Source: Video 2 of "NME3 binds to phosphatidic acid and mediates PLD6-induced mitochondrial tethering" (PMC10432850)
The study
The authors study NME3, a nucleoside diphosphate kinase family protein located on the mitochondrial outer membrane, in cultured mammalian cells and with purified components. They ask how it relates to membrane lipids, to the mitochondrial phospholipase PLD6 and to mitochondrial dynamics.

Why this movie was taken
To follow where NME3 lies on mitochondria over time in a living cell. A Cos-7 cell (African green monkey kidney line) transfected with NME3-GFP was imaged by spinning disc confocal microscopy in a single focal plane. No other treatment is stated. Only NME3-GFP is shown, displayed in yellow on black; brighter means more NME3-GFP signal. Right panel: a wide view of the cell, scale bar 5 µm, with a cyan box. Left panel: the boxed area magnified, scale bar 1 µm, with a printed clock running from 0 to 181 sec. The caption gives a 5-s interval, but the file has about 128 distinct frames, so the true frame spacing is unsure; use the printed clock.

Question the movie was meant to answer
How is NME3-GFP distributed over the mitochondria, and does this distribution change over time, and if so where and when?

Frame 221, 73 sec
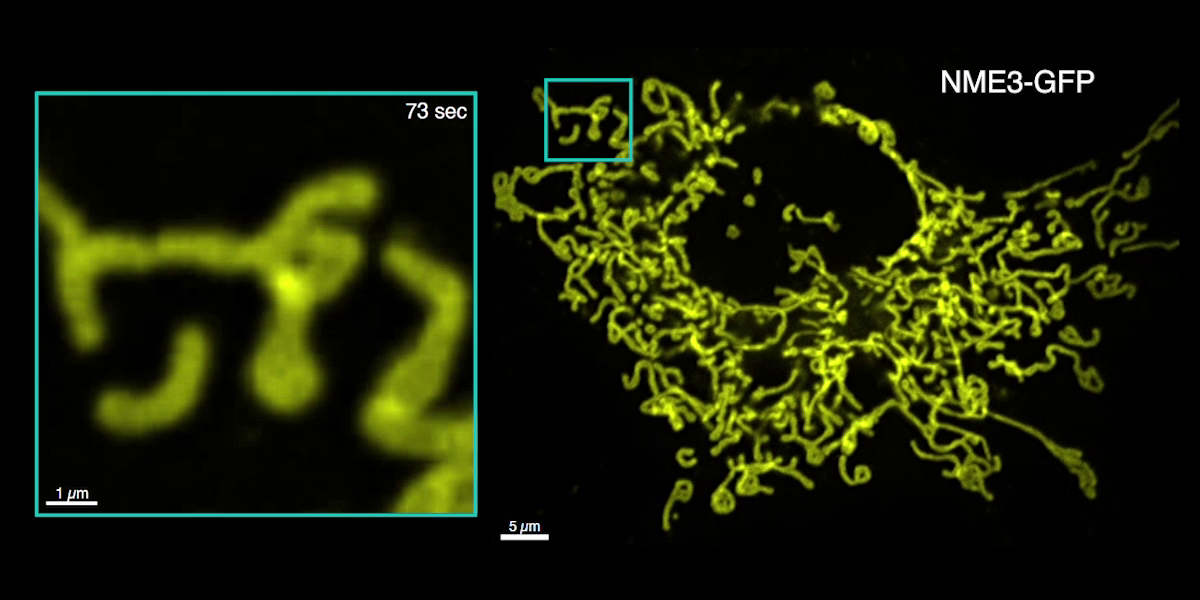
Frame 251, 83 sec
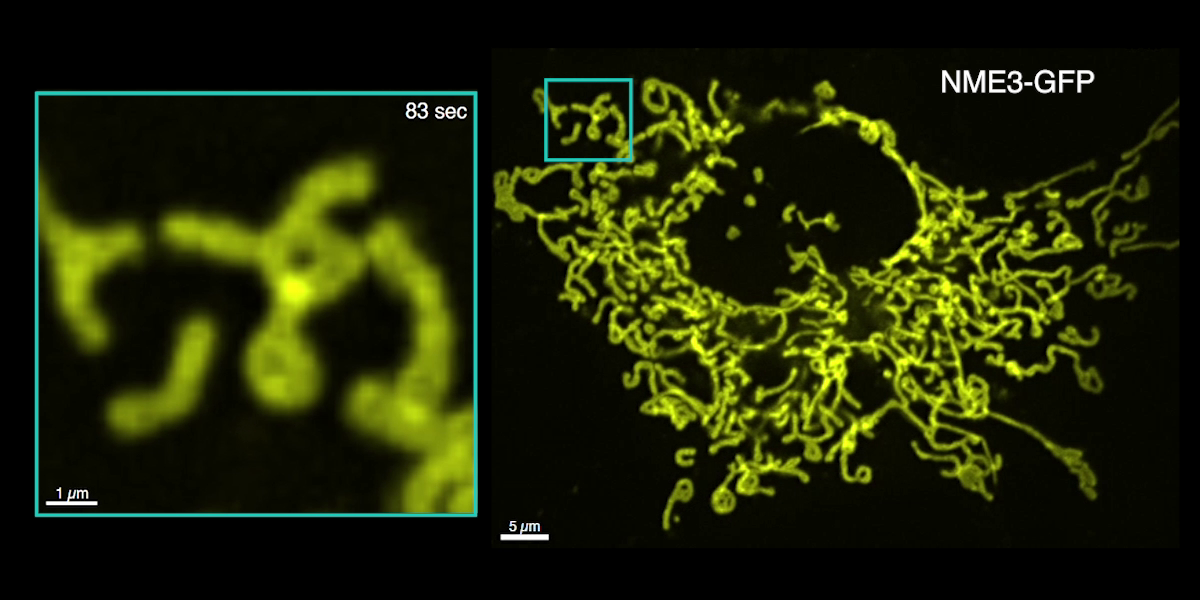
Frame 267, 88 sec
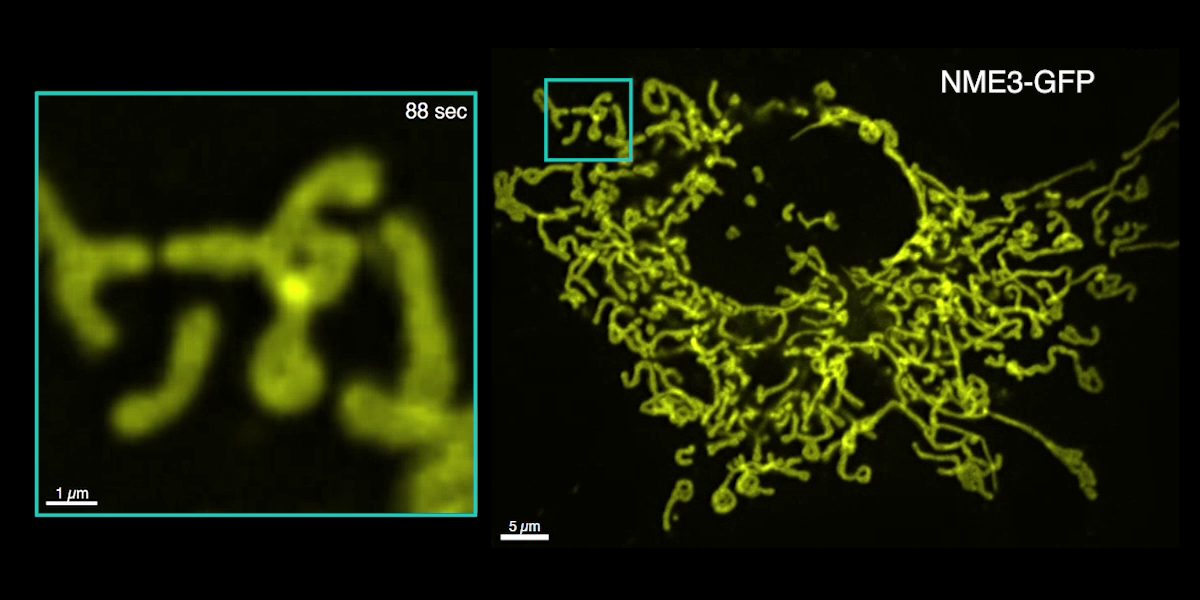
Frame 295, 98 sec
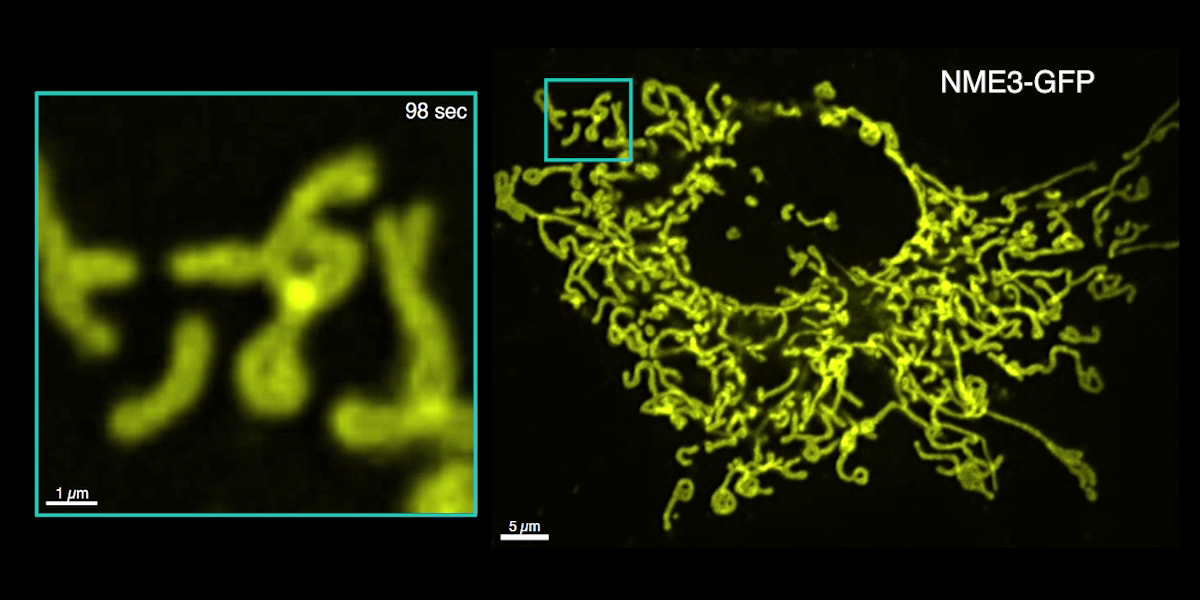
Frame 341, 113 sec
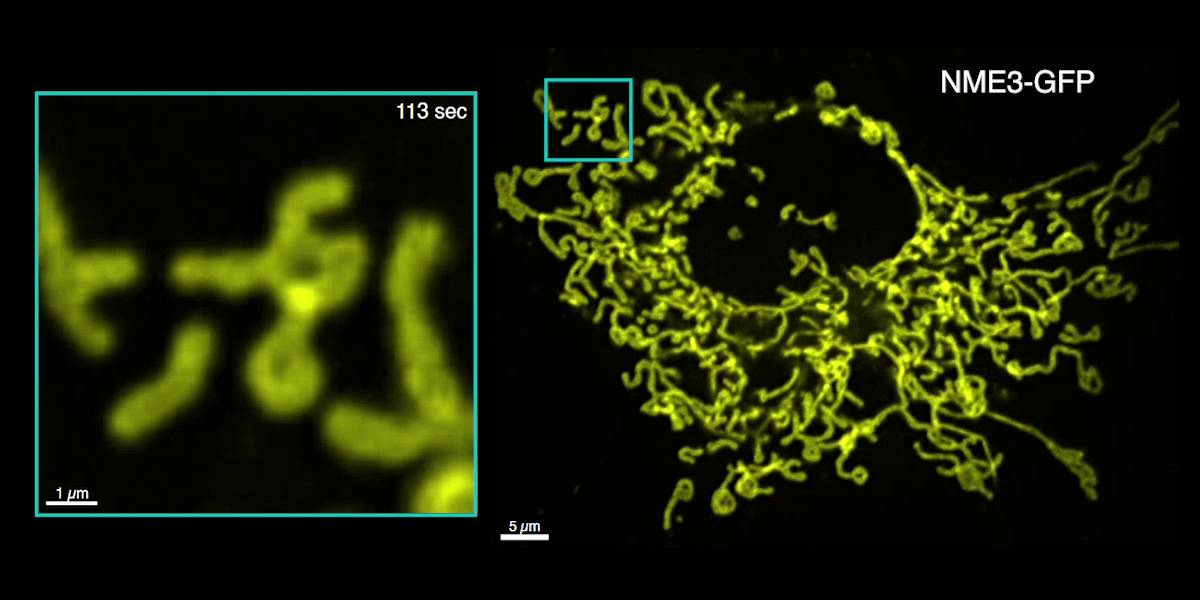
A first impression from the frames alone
An NME3-rich junction stays arrested for almost two minutes, neither dispersing, separating nor dividing. Seen: a compact NME3-GFP spot is present at every sampled time from 68 to 181 sec, while the bulb rounds and stretches, the loop changes shape and nearby contacts form and break. The neck stays continuous. Known: outer-membrane tethering normally leads to fusion or release, and NME3 is reported to bind phosphatidic acid and tether mitochondria. Inference: this may be a docked state that stalls before fusion, possibly because excess NME3 tethers without enough mitofusin activity. A process lying over the loop would give similar brightness, and the spot is near the display ceiling.

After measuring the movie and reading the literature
A lasting bright NME3 spot between touching mitochondria
In one contact in one cell, a bright spot of the protein NME3 lasts for nearly two minutes, but the movie cannot show whether the two mitochondria are stalled before fusing, already fused, or simply overlapping, and the paper already plots long unfused contacts as the most common outcome.

The tests that would decide this claim cannot be run here: the movie has no second outer-membrane marker, no depth and no content-mixing marker. What follows is one contact in one cell.

Where the neck of a bulb-shaped mitochondrion meets a looped one, NME3-GFP forms a compact spot 1.79-2.11 times the typical mitochondrial brightness in 23 of 23 images from 68 to 181 sec. The magnified panel is clipped there, but the less clipped wide panel gives 1.77-2.09. The neck shows no gap. The observation is confirmed.

It needs two corrections. The brightness at 10-20 sec fell to about 1.3 at 25-30 sec, with no distinct spot, while the neck stayed unbroken, then rebuilt. And within the window the bright area shrinks by about a quarter.

'Arrested before fusion' goes beyond the movie. An unbroken neck that never parts is what fused outer membranes would also look like. The only content marker for this contact, mito-BFP in Fig. 4A, stops at 25 s. That figure is titled 'prior to fusion', but no panel shows this pair's outcome. Spot and bulb do not move clearly in step either.

Real enrichment is likelier than not. A branch in the same organelle reaches only 1.20-1.44, three brief contacts in the panel show at most 1.29, and NME3 exceeds Tom20 at contacts in swelled cells (Fig. S5C). Against this, a ratio near 2 is what two stacked tubes would give, a crowded crossing reaches 1.85, and about 53 other spots in the cell are as bright and as lasting, many in crowded areas. Duration alone is not special.

The general phenomenon is in the paper. Fig. 4D gives 'not fusion > 1 min' as the commonest fate of NME3-GFP contacts, 39.0% of 41 sites in 5 cells, against 21.0% for Tom20-GFP. Fusion rises too, from 15.8% to 29.3%, which argues against surplus NME3 simply blocking it. Stable tethering without fusion is known for a mitofusin variant, and docked intermediates are known in yeast.

The other movies cannot test it. What is left over is small: the lapse, return and slow shrinkage of one spot after 25 s. Unsaturated stacks with a second outer-membrane marker and photoactivated matrix GFP would settle it.

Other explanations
1. Overlap of neck tip and loop rim or folded membrane, no enrichment (about 30%). For: rim plus neck sums to 252-295 grey levels against a spot of 231-253, and a less clipped ratio near 2 fits two layers; nearby crossing up to 1.85; many similar lasting spots. Against: lapse at 25-30 sec with the neck unbroken, though a small change in lie could do that.
2. Outer membranes already fused, NME3 left at a curved node (25%, within the 65%). For: unbroken neck, stable distance, partners joined to the end; NME3 also binds highly curved liposomes; Fig. 4A is titled 'prior to fusion'. Against: mito-BFP shows a dark gap at the neck at 10-20 s, though a thin neck may lack matrix; nothing later is shown.
3. Stall from excess NME3 (10%, within the 65%). For: overexpression; contacts over 1 min without fusion 39.0% with NME3-GFP against 21.0% with Tom20-GFP. Against: fusion also rises, 15.8% to 29.3%.
4. Focus, bleaching, clipping or repeated frames (about 5%): median level flat, updates real, less clipped panel agrees.

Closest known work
Nearest: PMC10432850 (source, opened): same protein, same contact, same class of long unfused contact. Left over: the time course of this one spot after 25 s (lapse, return, slow shrinkage).
PMC9568670 (opened, passages): a mitofusin variant gives stable tethering that blocks fusion; same idea of a stalled state, different protein, no single-contact time course in the passages read.
PMC4929004 (opened, passages): yeast mitochondria in vitro form tethered and docked intermediates, stabilised at 4°C; same stage, no NME3.
PMC10938004 (opened, passages): NME3 in DRP1-dependent mitophagy; cites the tethering role, no contact dwell time in the passages read.
PMC7404397 and PMC3359327: abstracts only, not opened.

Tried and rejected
Neck widths were dropped because profiles ran into neighbours, and the 25-s bulb position in a check was wrong (redone). Co-motion of spot and bulb was weak and is not used as support. In a check the 'loop-right' trace at 56 s has the same value as 'bulb-right' and probably ran through the bulb, so later loop-right values are not used. Two searches on mitofusin foci and kiss-and-run found nothing closer. PMC10501386, the commentary, could not be opened. One script ran out of memory and was redone.

